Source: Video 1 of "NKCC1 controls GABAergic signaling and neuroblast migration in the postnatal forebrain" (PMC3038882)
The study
The authors culture 300 µm sagittal forebrain slices from 7-day-old C57BL/6J mice. They inject lentivirus into the subventricular zone (SVZ) to label neuronal precursors with GFP and alter NKCC1 levels, and test what NKCC1 and GABA-A receptor signalling do in neuroblasts of the rostral migratory stream (RMS), the path between the SVZ and the olfactory bulb (OB).

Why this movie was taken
It is the control for a comparison with NKCC1-knockdown cells (Video 2). Cells carry a vector encoding GFP and a non-target scrambled shRNA; no drug is mentioned. Bright signal on a dark background is GFP fluorescence, filling transduced cells only. Single panel. Each frame should be a maximum projection of a z-stack from an inverted fluorescence microscope (20× objective), taken every 20 min for 3 h. For analysis the RMS was aligned with the horizontal axis; which side faces the OB is not stated for this movie. No scale bar or clock is given.

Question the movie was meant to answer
Do control neuroblasts in the RMS change position over 3 h and, if so, how far, how fast and in which directions?

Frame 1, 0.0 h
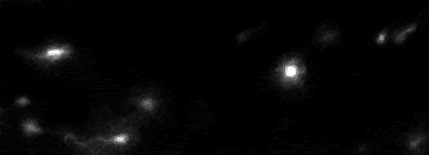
The rostral migratory stream carries neuroblasts born in the SVZ to the olfactory bulb, where they become interneurons. In other work, a leading process extends, the centrosome advances into a swelling ahead of the nucleus, and actomyosin and microtubule forces then pull the nucleus forward, so the soma moves in jumps separated by pauses. Adult neuroblasts travel inside astrocytic tubes, but at this age the tube has not yet formed and radial glial processes cross the stream instead (PMC9910579). NKCC1 imports chloride, so GABA-A receptor opening can depolarise these immature cells and raise their calcium (PMC3904109), which may influence motility. These control cells carry a scrambled shRNA, so NKCC1 should be intact and their movement should set the baseline for knockdown.

At the start, GFP picks out roughly ten scattered cells; their unlabelled neighbours and the glia are invisible. Several have a migratory shape: one soma is stretched nearly along the stream axis with a faint taper at one end. A slimmer cell joins a long, thin, wavy process that runs to a second labelled soma, so the process could belong to either cell or to both. One very bright cell looks round with no clear process; it may be pausing, pointing in depth, or not a migrating neuroblast, and projection hides which. Polarity suggests an axis of travel, but one frame cannot show movement, and a process alone does not prove which end leads.

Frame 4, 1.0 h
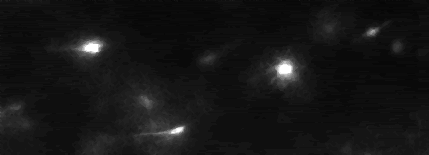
The control neuroblasts are migrating individually, not drifting with the slice: the round bright cell and a dim cell beside the slimmer cell's path barely shift, while two polarised cells advance along the stream axis in the same direction. The slimmer cell travels between three and four soma lengths, and the brighter stretched cell a little over two. Their pace is uneven. The brighter cell advances about one and a half soma lengths in the first 20 min, then nearly stops and rounds up at 0.7 h, and moves less than a soma length before 1.0 h, by which time it is stretched again. This is a pause between advances, as expected of saltatory migration. The slimmer cell slows too but does not stop. Both drag a tapered process behind the soma, so these processes are trailing, as expected if actomyosin contraction behind the nucleus helps push the soma forward and the rear is then retracted. At 0.3 h the slimmer cell's process carries a small swelling where its soma had been. No clear leading process is visible; it may be too thin or dim.

A fainter cell stays put until 0.3 h and then moves about two soma lengths the opposite way, its tail pointing back, so travel is not uniform even with NKCC1 presumably intact. Two neighbours beyond the round cell change shape but shift less than a soma length. Other cells have faded, perhaps by leaving the imaged depth.

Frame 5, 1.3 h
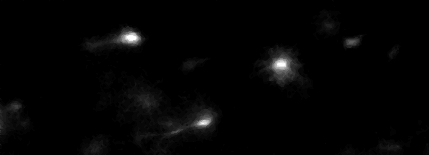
The two leading polarised neuroblasts keep migrating in the same direction, but the brighter one, which had nearly stopped, now makes the larger advance: about two and a half soma lengths in 20 min, against about one and a half for the slimmer cell. If their somata are about 10 µm long, that is around 70 and 45 µm/h, on either side of the 58–61 µm/h reported for moving control neuroblasts in postnatal mouse slices (PMC4324876). Their rears behave differently. The slimmer cell's soma moves ahead while the far end of its thin tail stays nearly in place, so the tail stretches and keeps a brighter segment where the soma had been. The brighter cell's faint, broad tail now ends near its former soma position, suggesting that its rear has followed. Soma advance and tail retraction are probably only loosely coupled, with adhesion holding the slimmer cell's tail.

Opposite travel continues: the faint cell between them and the round cell moves the other way, tail behind. A small cell beyond the round one makes its first clear advance in that direction too, losing its pointed ends. The round cell barely shifts, arguing against slice drift along the stream. Control neuroblasts therefore move in both directions.

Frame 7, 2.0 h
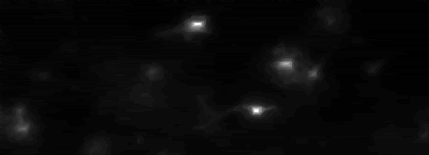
Both leading neuroblasts keep translocating in the same direction, the brighter cell by about four soma lengths in 40 min and the slimmer by about three. The brighter cell slows a little in the second 20 min, while the slimmer holds its earlier pace, and neither stops at the sampled times; shorter pauses could still be missed. The slimmer cell now shows a short tapered process ahead of its soma, the first clear candidate for a leading process. Its thin tail reaches back only to about where the soma lay at 1.3 h, so the previously lagging rear has since been retracted, supporting loose coupling between soma advance and tail release. The brighter cell's broad tail has also followed.

Opposite travel continues: the faint cell moves about two soma lengths back, becoming rounder and losing its visible tail without slowing. Beyond the nearly stationary round cell, the small cell advances obliquely through an intermediate position at 1.7 h to lie beside it, and a dimmer one has shifted the same way. That traceable path makes it an arriving neuroblast rather than a daughter of the round cell.

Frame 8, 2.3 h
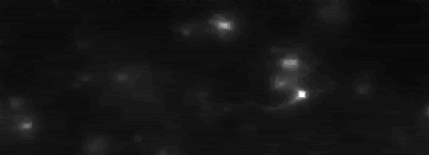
The slimmer neuroblast makes its fastest visible advance, almost three soma lengths in 20 min, about 1.7 times its average over the previous 40 min. This uneven pace fits saltatory migration, though one interval may hold several jumps. The soma has moved beyond the earlier leading taper and turned obliquely toward the round cell; its curved tail still traces the route, so the rear probably lags a rapid pull or push on the nucleus. A faint taper may lie ahead. The brighter polarised cell advances between one and a half and two soma lengths, leaving a small faint body behind that could be a tail swelling or another cell.

The small neighbour has probably passed the nearly stationary round cell in the opposite direction, and a dimmer cell behind it keeps moving the same way. The faint cell between the leaders and the left-behind group also continues backward about two soma lengths, its longest step so far, although it is rounded with no clear tail. Control neuroblasts thus pass one another in both directions, with different speeds and brief detours.

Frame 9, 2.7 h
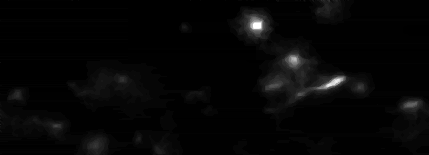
The slimmer neuroblast continues forward beyond the nearly stationary round cell, its soma about two soma lengths on, less than its last jump. The soma is now drawn out into the path of the faint taper seen ahead of it at 2.3 h, supporting that taper as a leading process. Its trailing process runs back to a small swelling at the former soma site, as after earlier advances; a dim stretch still reaches behind the swelling, while the faintest far tail is no longer seen. The nucleus is probably being pulled or squeezed forward while adhesion holds the rear.

The brighter cell advances about two soma lengths but looks compact, its tail no longer evident, so rounding does not mean stopping. The faint body behind it stays put, making another cell or a shed fragment likelier than an attached tail swelling.

A cell far behind also seems to advance in this direction, trailing a faint tail. The small neighbour edges the opposite way, as probably does a cell entering ahead of the leaders, while the faint backward-moving cell appears to pause.

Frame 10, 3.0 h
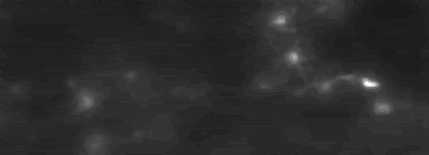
The slimmer neuroblast keeps migrating, its compact soma advancing about two soma lengths along a curved path, with the trailing process still reaching almost to the small swelling seen at 2.7 h. The soma has therefore moved ahead of a lagging, probably anchored, rear again. A round body now lies on this process near the former soma site; it may be a tail swelling, or the dim cell formerly just ahead, having moved back past the leader. That dim cell had been coming this way, is no longer seen ahead and was about as bright as this body, so a passing cell is plausible.

The brighter leader also advances, less than before, while the cell that entered ahead travels almost two soma lengths the opposite way. The small neighbour edges backward too. Far behind, a rounder cell has probably come obliquely forward from the tailed cell's position.

The round cell stays put, but thin processes seem to leave it, so it may be a paused neuroblast or a branched non-migrating cell; the raised background could simply reveal them. Over 3 h, control neuroblasts moved both ways at uneven speeds, setting the baseline for knockdown.

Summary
Neuroblasts in the rostral migratory stream travel individually here, although unlabelled neighbours and glia may guide them; at this age the adult astrocyte tube has not yet formed (PMC9910579). In other work, a leading process extends and cytoskeletal forces then move the nucleus in jumps, while NKCC1-dependent chloride loading can make GABA depolarising. These scrambled-shRNA cells should retain NKCC1.

From 0.0 to 1.3 h, two polarised neuroblasts advanced the same way, each trailing a process, while a fainter cell went the opposite way. The brighter leader nearly stopped and rounded up at 0.7 h, then made its largest advance between 1.0 and 1.3 h. By 2.0 h the slimmer leader had withdrawn much of its long tail and showed a short taper ahead. It made its fastest advance by 2.3 h, then stretched beyond the nearly stationary round cell at 2.7 h. The brighter leader became compact yet kept going. A small neighbour passed the round cell in the opposite direction between 2.0 and 2.3 h, and the faint cell paused near the end. By 3.0 h the slimmer cell was still advancing, a process stretched behind it. The molecular forces were not imaged.

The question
Yes: control neuroblasts change position. Of roughly ten cells labelled at the start, five clearly move, at least three stay nearly put, and the rest are too blurred or ambiguous to score. The two leaders move about 13–15 soma lengths in 3 h. If a soma is 10 µm, that is roughly 130–150 µm, or 45–50 µm/h on average. Single 20 min steps range from almost nothing to nearly three soma lengths, so the fastest are around 70–85 µm/h. Moving control neuroblasts in other postnatal slices average 58–61 µm/h, and about 70% show net movement toward the OB (PMC4324876). Both leaders move mainly along the stream in one direction, with oblique detours. The faint cell and the small neighbour move about seven soma lengths the opposite way, a dimmer cell about four by 2.7 h, and another cell also moves that way from 2.7 to 3.0 h. The round cell shifts less than about one soma length, sideways. Several other still cells shift sideways with it, so a little of the oblique movement may be slice drift, but the travel along the stream is not. The movie answers clearly that cells move, and in both directions. It answers distance and speed only partly: there is no scale, identities are sometimes ambiguous, and depth is projected. It cannot say which direction leads to the OB or what NKCC1 contributes.

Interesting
1. The slimmer neuroblast's soma and rear advance out of step: its tail lags at 1.3 h, is shorter by 2.0 h and stretches again by 3.0 h. At 0.3, 1.3 and 2.7 h a swelling or brighter segment stays on the tail where the soma had been. Adhesion may hold cytoplasm and the rear until they are released. I am fairly sure of the lag and the recurring swelling, unsure of the cause. Imaging adhesion and myosin reporters every 1–2 min, with myosin or integrin inhibition, would test it.

2. The two leaders keep similar average speeds with different shapes and rhythms. The brighter one rounds up when nearly stopped at 0.7 h but is also compact while moving at 2.7 h, so shape alone does not report its phase; the other repeatedly stretches and never stops at the sampled times. They may use different migration modes or meet different spaces; process brightness and depth could also explain it. Confidence is moderate. Membrane, nuclear and centrosome labels in 3D, with glia labelled, would help.

3. Neuroblasts pass close to the round cell from both directions, and the slimmer leader's path bends nearby. It may be a paused neuroblast or a glial cell acting as an obstacle or guide, or merely overlap in projection. Confidence is low. Staining for doublecortin and GFAP after imaging, plus ablating the cell, would test this.

